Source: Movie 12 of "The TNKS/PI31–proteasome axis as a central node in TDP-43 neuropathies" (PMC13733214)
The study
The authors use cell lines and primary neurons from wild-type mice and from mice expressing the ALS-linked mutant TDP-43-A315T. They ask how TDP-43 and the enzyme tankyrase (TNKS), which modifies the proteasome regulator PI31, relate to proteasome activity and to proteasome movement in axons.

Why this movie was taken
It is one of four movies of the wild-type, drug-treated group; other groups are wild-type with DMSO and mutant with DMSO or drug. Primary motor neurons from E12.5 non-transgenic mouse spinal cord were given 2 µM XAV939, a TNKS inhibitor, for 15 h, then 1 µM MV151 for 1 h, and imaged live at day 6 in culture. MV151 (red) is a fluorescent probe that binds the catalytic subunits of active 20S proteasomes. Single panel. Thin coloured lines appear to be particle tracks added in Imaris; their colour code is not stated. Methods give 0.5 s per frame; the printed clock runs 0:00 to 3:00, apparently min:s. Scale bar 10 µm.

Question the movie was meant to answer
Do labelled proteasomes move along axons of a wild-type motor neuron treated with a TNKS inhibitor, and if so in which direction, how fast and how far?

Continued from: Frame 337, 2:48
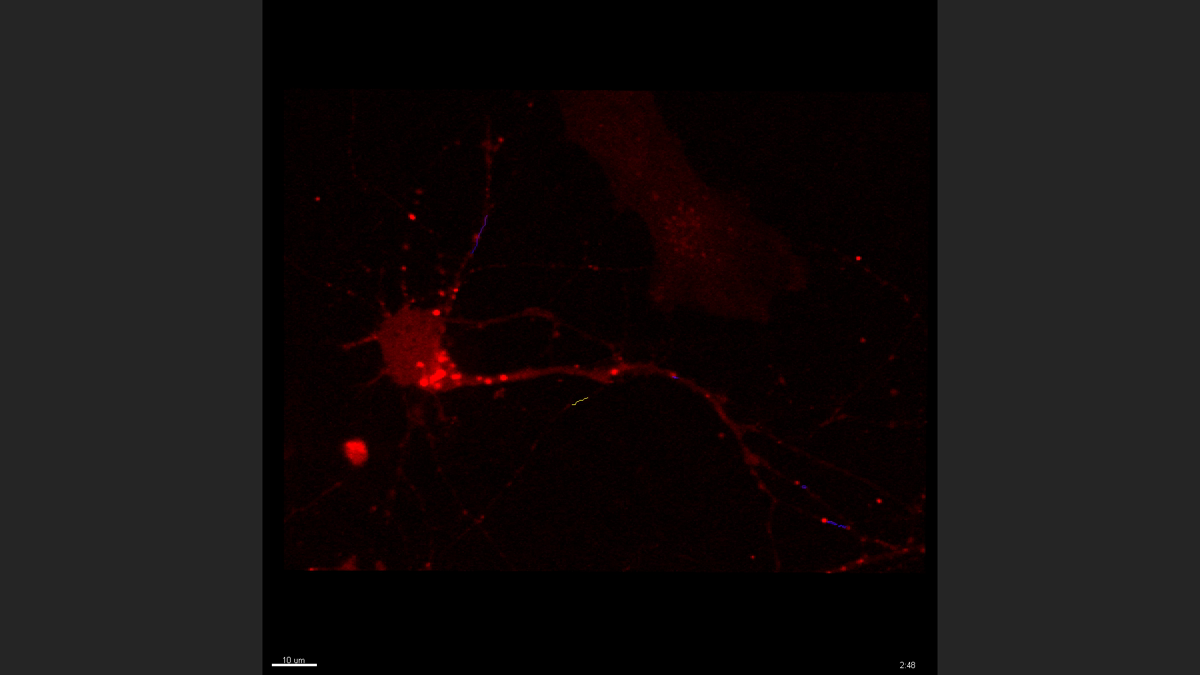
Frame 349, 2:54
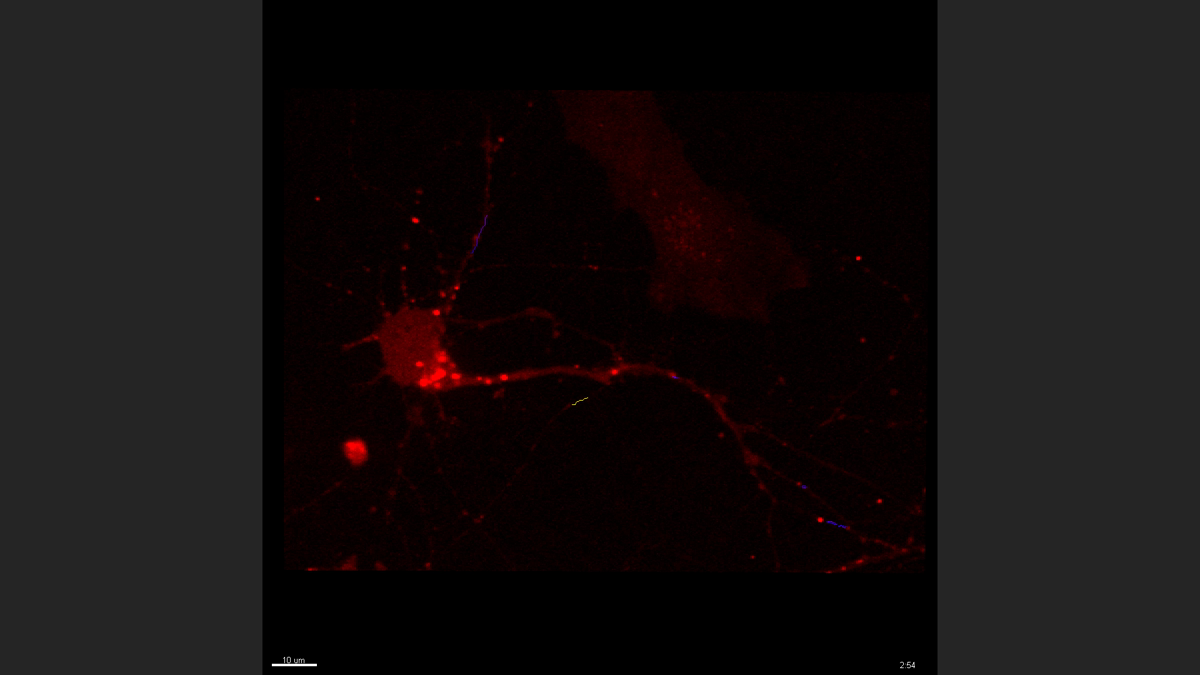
The outer distal proteasome-bearing particle keeps creeping toward the soma, by another 0.9 µm or so, while the fainter punctum beyond it in the same branch holds its place. Its inward steps since about 2:16 now total just over 4 µm, still near 0.1 µm/s, about 1 µm more than needed to undo the outward burst. A simple elastic recoil should stop near its starting point, so the slight overshoot modestly favours repeated dynein pulls if this branch is axonal. The inner particle, in the neighbouring branch, shifts less than about 0.5 µm.

In the outlying fine neurite, the compact spot containing the joined cargoes shifts about 1 µm toward the soma, gradually at first and more after 2:52, while puncta in an adjacent neurite and one farther along its own neurite stay fixed. Another forward shift as one spot supports linked cargoes carried by a motor, but one cargo could simply be hidden. Puncta along the thick process and the basal cluster remain paused.

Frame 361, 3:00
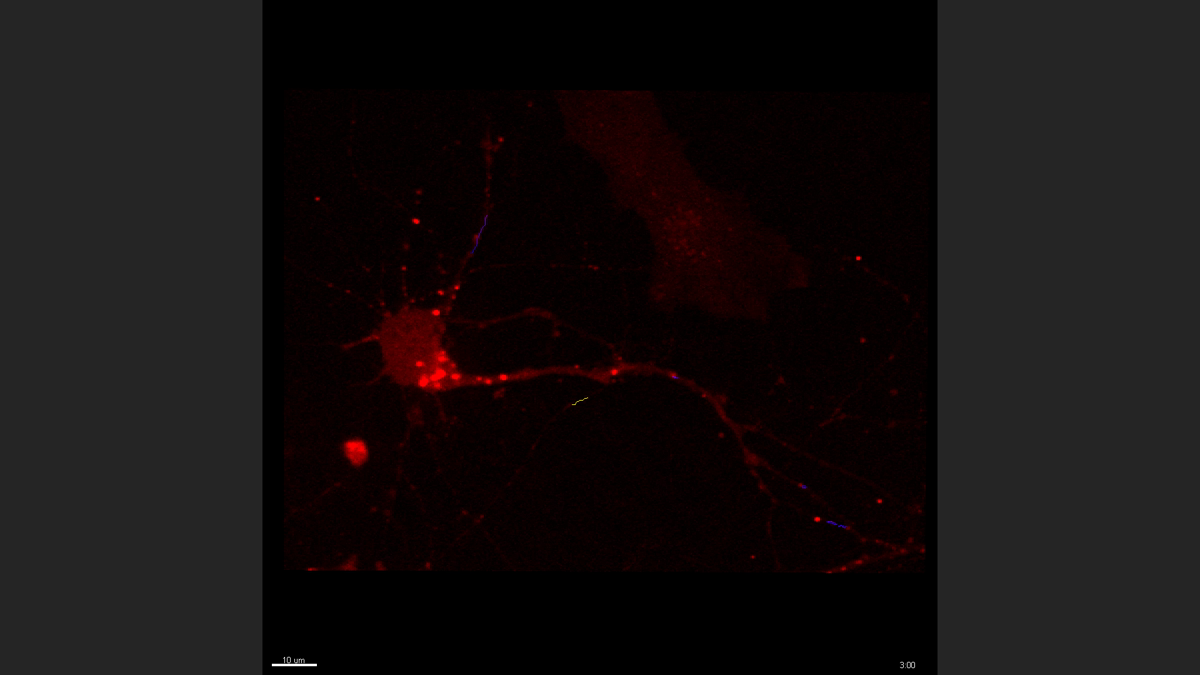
The outer distal proteasome-bearing particle continues its slow return toward the soma, by about 0.6 µm, mostly near the end. Its inward steps since about 2:16 now total roughly 5 µm, taking it nearly 2 µm past where the outward burst began. Simple recoil therefore becomes less likely, and halting motor pulls, by dynein if this branch is axonal, fit better. The inner particle, in the neighbouring branch, probably shifts a little outward, by under 1 µm. The joined cargoes in the outlying fine neurite, the thick process and the basal cluster stay put.

Over the 3 min, labelled proteasomes in this XAV939-treated neuron stayed mobile in both directions, but only a few moved, with long pauses. The longest net movements went toward the soma: about 15 µm in the outlying neurite and nearly 7 µm in a second fine neurite, both at 0.1 µm/s or less on average. A faster 9 µm run early on, about 0.5 µm/s, rests on a track mark alone. Outward bursts reached only 3 to 4 µm. The thick process showed no sustained run. Whether TNKS inhibition changed transport needs the DMSO neurons.

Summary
Motor neurons make most proteins in the soma but must degrade them along their processes too. In other work, kinesin and dynein carry proteasomes, with PI31 an adaptor for dynein-based transport in axons (PMC12148024); TNKS modifies PI31. In this XAV939-treated neuron, most MV151-labelled particles paused or jittered. The longest movement was in an outlying fine neurite, where one particle went haltingly about 15 µm toward the soma in 3 min, meeting a second cargo at 2:01; the pair then advanced as one spot. In a second fine neurite, a dimmer particle crept nearly 7 µm toward the soma, fastest after 2:22. A particle below the thick process covered about 7.5 to 8 µm (1:55 to 2:40). In one distal branch, a bright particle shuttled back and forth, with an outward burst of 3 to 4 µm (1:38 to 2:09) and a return of about 5 µm (2:16 to 3:00); in the next branch, another moved inward near 1:30 and drifted partly back. A faster run in the thinner process, about 9 µm at 0.5 µm/s (0:00 to 0:18), is shown only by its track mark. The thick process showed only a 2 µm shuttle near its base. The basal cluster stayed put as a whole, although its individual bodies rearranged.

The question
Partly. Labelled proteasomes do move in neurites of this treated wild-type neuron. Net movement is mostly toward the soma: about 15 and 7 µm in two fine neurites, at 0.1 µm/s or less on average with pauses included. The marked run in the thinner process was faster, about 0.5 µm/s (0:00 to 0:18), but no separate MV151 spot could be seen under the mark. Outward bursts were short, 3 to 4 µm at up to about 0.5 µm/s (1:38 to 2:09). Fixed puncta in the same neurites show that these fibres were not simply sliding. Axonal transport is not established: no marker identifies the axon, the thick process could be a large dendrite, and it shows no sustained run. Anterograde or retrograde labels are therefore provisional. One neuron without its DMSO control cannot show whether XAV939 changed transport.

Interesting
1. Two outlying cargoes met at 2:01, separated at 2:19, rejoined about 1.2 µm farther on and then advanced about 2.5 µm as one spot. They may be tethered together or share a carrier; confidence is low to moderate, since overlap or focus loss could mimic this. Two-colour proteasome labelling with super-resolution live imaging would test it.

2. The basal cluster contains bright, separate bodies that rearrange. A similar small punctum came into view in the soma near 0:22, crossed to the far margin, waited at a neurite mouth, then left at about 1 µm/s (1:15 to 1:19). These could be lysosomes or autophagosomes holding proteasomes or trapped probe rather than free proteasomes; confidence is moderate that they are vesicle-like, low on identity. LysoTracker or LC3 co-imaging, a tagged proteasome subunit and MV151 competition with a proteasome inhibitor would distinguish these.

3. The flat neighbour, probably non-neuronal, extends one margin away from the neuron by about 5 µm late on (1:36 to 3:00), while its MV151 signal stays diffuse with faint central puncta. It may be spreading or migrating, with differently organised proteasomes; confidence is moderate for protrusion, low for the rest. Cell-type markers, a membrane label and longer imaging would test this.

